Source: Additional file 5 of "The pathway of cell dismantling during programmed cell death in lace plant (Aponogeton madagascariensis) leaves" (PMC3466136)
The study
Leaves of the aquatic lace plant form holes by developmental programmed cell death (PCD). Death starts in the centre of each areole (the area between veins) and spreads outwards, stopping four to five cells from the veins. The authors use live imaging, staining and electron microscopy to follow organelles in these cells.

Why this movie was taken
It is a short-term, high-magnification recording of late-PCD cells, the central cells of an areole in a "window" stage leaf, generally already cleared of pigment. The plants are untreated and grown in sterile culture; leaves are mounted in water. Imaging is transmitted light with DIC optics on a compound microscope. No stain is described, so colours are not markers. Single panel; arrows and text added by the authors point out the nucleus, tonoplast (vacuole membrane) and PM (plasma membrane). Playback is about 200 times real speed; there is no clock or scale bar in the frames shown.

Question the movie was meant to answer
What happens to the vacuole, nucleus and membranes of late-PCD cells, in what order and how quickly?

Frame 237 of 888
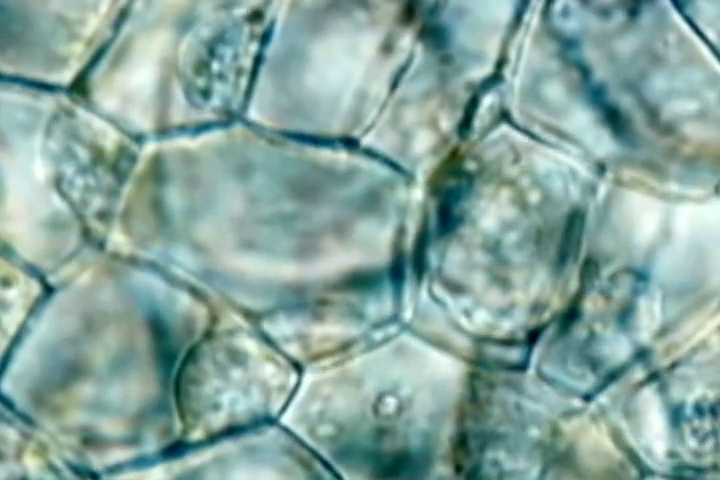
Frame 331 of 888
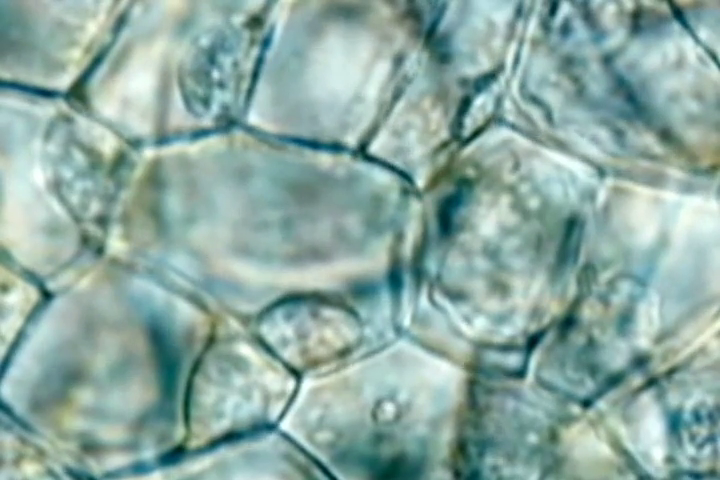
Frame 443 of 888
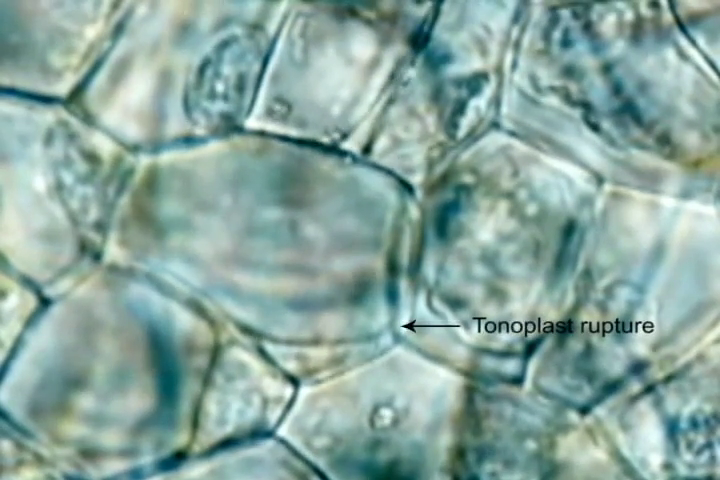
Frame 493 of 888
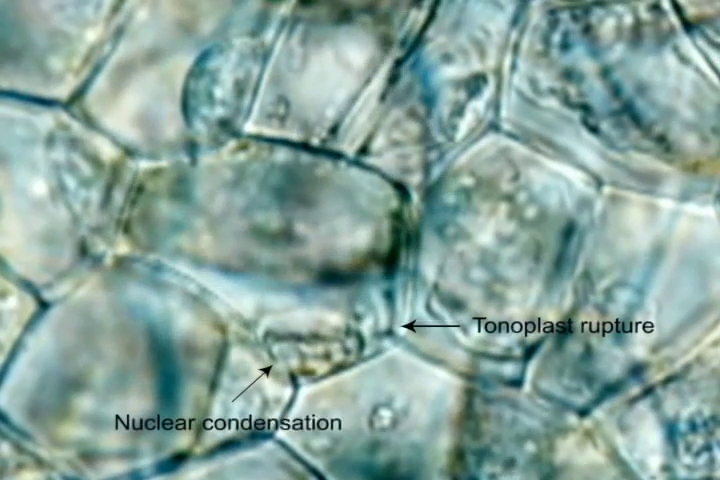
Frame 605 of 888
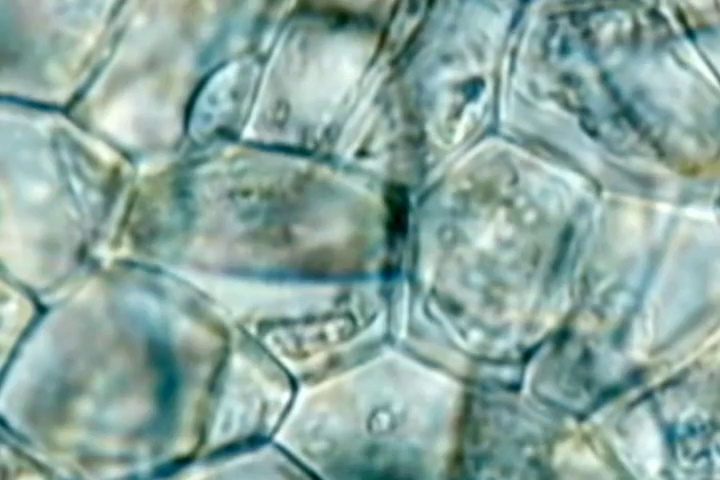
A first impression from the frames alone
Turgor is lost some 40 frames after the rupture label, raising a leak-then-collapse possibility. The rupture label appears at about 423, yet the walls stay stretched and sap clear until about 465, when several walls relax together over a few minutes at the assumed frame rate. A large tear should drop turgor quickly. Either the label anticipates the event, or a small permeabilisation precedes gross failure, or the plasma membrane still holds osmotic pressure after sap and cytoplasm mix and turgor falls only when the plasma membrane becomes leaky. The last option would make the wall relaxation a marker of PM permeability, not tonoplast rupture.

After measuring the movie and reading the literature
Rupture caption comes early; no slow leak shown
In two of two captioned dying lace plant cells the words "Tonoplast rupture" appear about 46-65 frames before anything in the cell moves abruptly, so the apparent delay between rupture and slackening of the walls comes from caption timing and is not evidence of a slow leak.

No stain reports either membrane in this movie, so the test that would settle the reader's question (dye mixing, propidium iodide entry and wall position together) cannot be run. What can be tested is whether the caption marks the event. In two of two captioned cells it does not.

A plant cell's vacuole presses its contents against the wall, and turgor keeps the wall stretched. Here the vacuole flattens the nucleus, its membrane (the tonoplast) is said to rupture, and the cell goes slack. The first reader saw that the rupture caption comes well before the slackening, and suggested a leak followed by collapse.

The gap is real. The caption appears at frame 421. Five of five points on the cell's wall are nearly still until 461; the four well-tracked ones start inward at fitted frames 467-472. But the first abrupt internal change is at 463-465, close to the middle of the caption's 90-frame display. Until about 451 the dark line over the nucleus is still being pushed down, then it recoils. The nucleus changes abruptly at 471-473, although its own caption appears at 451. A slow change at the corner, 408-437, starts before the caption and looks like continued swelling.

In the file named S4 the caption, with the authors' own question mark, appears at 1529; the right wall stays still until 1585 and jumps by 1593. That caption is not centred on its event, some other points creep slightly beforehand, and arrest of the organelle aggregate has only weak support: one measure failed to show it, another agrees.

In this cell the walls start a few frames after the first internal step. The lag is not resolved in S4 or S6, so it stands in one of three cells. It could mean that the plasma membrane leaks just after the tonoplast, but one event seen in several focal planes explains it as well. I also withdraw the idea of a long interval before plasma membrane collapse: a dark line leaves the left wall by about 487-495, long before the collapse caption at 615, and in one S6 cell wall motion and detachment come within about six frames.

The paper describes rupture and later membrane collapse and its flowchart has no turgor step. Dye work in Arabidopsis root cap finds propidium iodide entry and vacuole collapse at similar average times. The proposed long delay is a caption artefact; the cause of wall slackening remains untested.

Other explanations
1. Small permeabilisation at about 421, then gross failure. Likelihood about 6%. For: gradual corner change at 408-437. Against: it starts before the caption and has no step, and the nuclear line advances until about 451.

2. Rupture at 421 with the plasma membrane (PM) holding pressure for 45 frames. Likelihood about 3%. For: mixing alone need not remove turgor (physical reasoning). Against: no mixing, nuclear release or recoil seen before 463.

3. Tonoplast fails at 463-465 and the PM leaks a few frames later (compatible with the best explanation). Likelihood about 15%. For: fitted wall onsets follow the first step in this cell. Against: not resolved in S4, where aggregate and wall signals rise in the same 4-frame step (1589-1593), nor in S6; so 1 of 3 cells. A single event at 463-473 seen in several focal planes fits as well.

4. Drift or refocus. Likelihood about 3%. Against: controls drift smoothly while opposite walls move inward. Brief focus changes cannot be fully excluded, especially in S4, where controls also lose self-correlation at some frames.

5. A neighbouring cell pushes the walls in. Likelihood about 5%. Neighbour pressure may supply the force, but timing follows this cell's interior.

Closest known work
Nearest: PMC3466136 (opened, source). Same movie, event and order. Left as new: only the measured wall timing and the demonstration that captions lead events.

PMC4302576 (opened by passages): lace plant; PM retraction follows tonoplast collapse in developmental and some induced deaths, absent in others. No wall timing in passages read.

PMC7615778 (opened by passages): Arabidopsis root cap. PI entry and vacuolar collapse both average about 10 min after nuclear envelope breakdown, variably; PM stays impermeable to proteins. Nearest to the membrane-leak question, with dyes; no wall timing in passages read.

PMC4802709 (opened by passages): rice cells with FDA and PI; vacuole shrinkage or rupture before full loss of membrane integrity.

Four searches showed no paper timing wall relaxation against tonoplast rupture; this is absence from titles and abstracts only.

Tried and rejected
Withdrawn from my first draft: that walls slacken about 140 frames before PM collapse. That used the PM caption, which is no more reliable than the rupture caption, and a check shows a line leaving the left wall by about 487-495. Whether this line is PM, tonoplast or both cannot be told.

First tracking run failed on a library argument, redone with template matching. Correlation to a reference was dominated by drift and captions. Aggregate motion energy in S4 did not show arrest. Lagged self-correlation gave weak support; its controls also dip at scattered frames (0.33-0.34 at 1613-1617 in the empty-vacuole control, 0.49 at 1629-1633 in the wall control). The S4 top-left junction track jumps at 1637 when a caption arrives, and the left-wall track jumps at 1529 with the caption, so neither was used at those frames. The first S6 cell had no clear rupture frame. S6 jumps at 219, 441-443 and 659-661 were avoided. S4 is kept only every 4th frame, too coarse for the short lag.

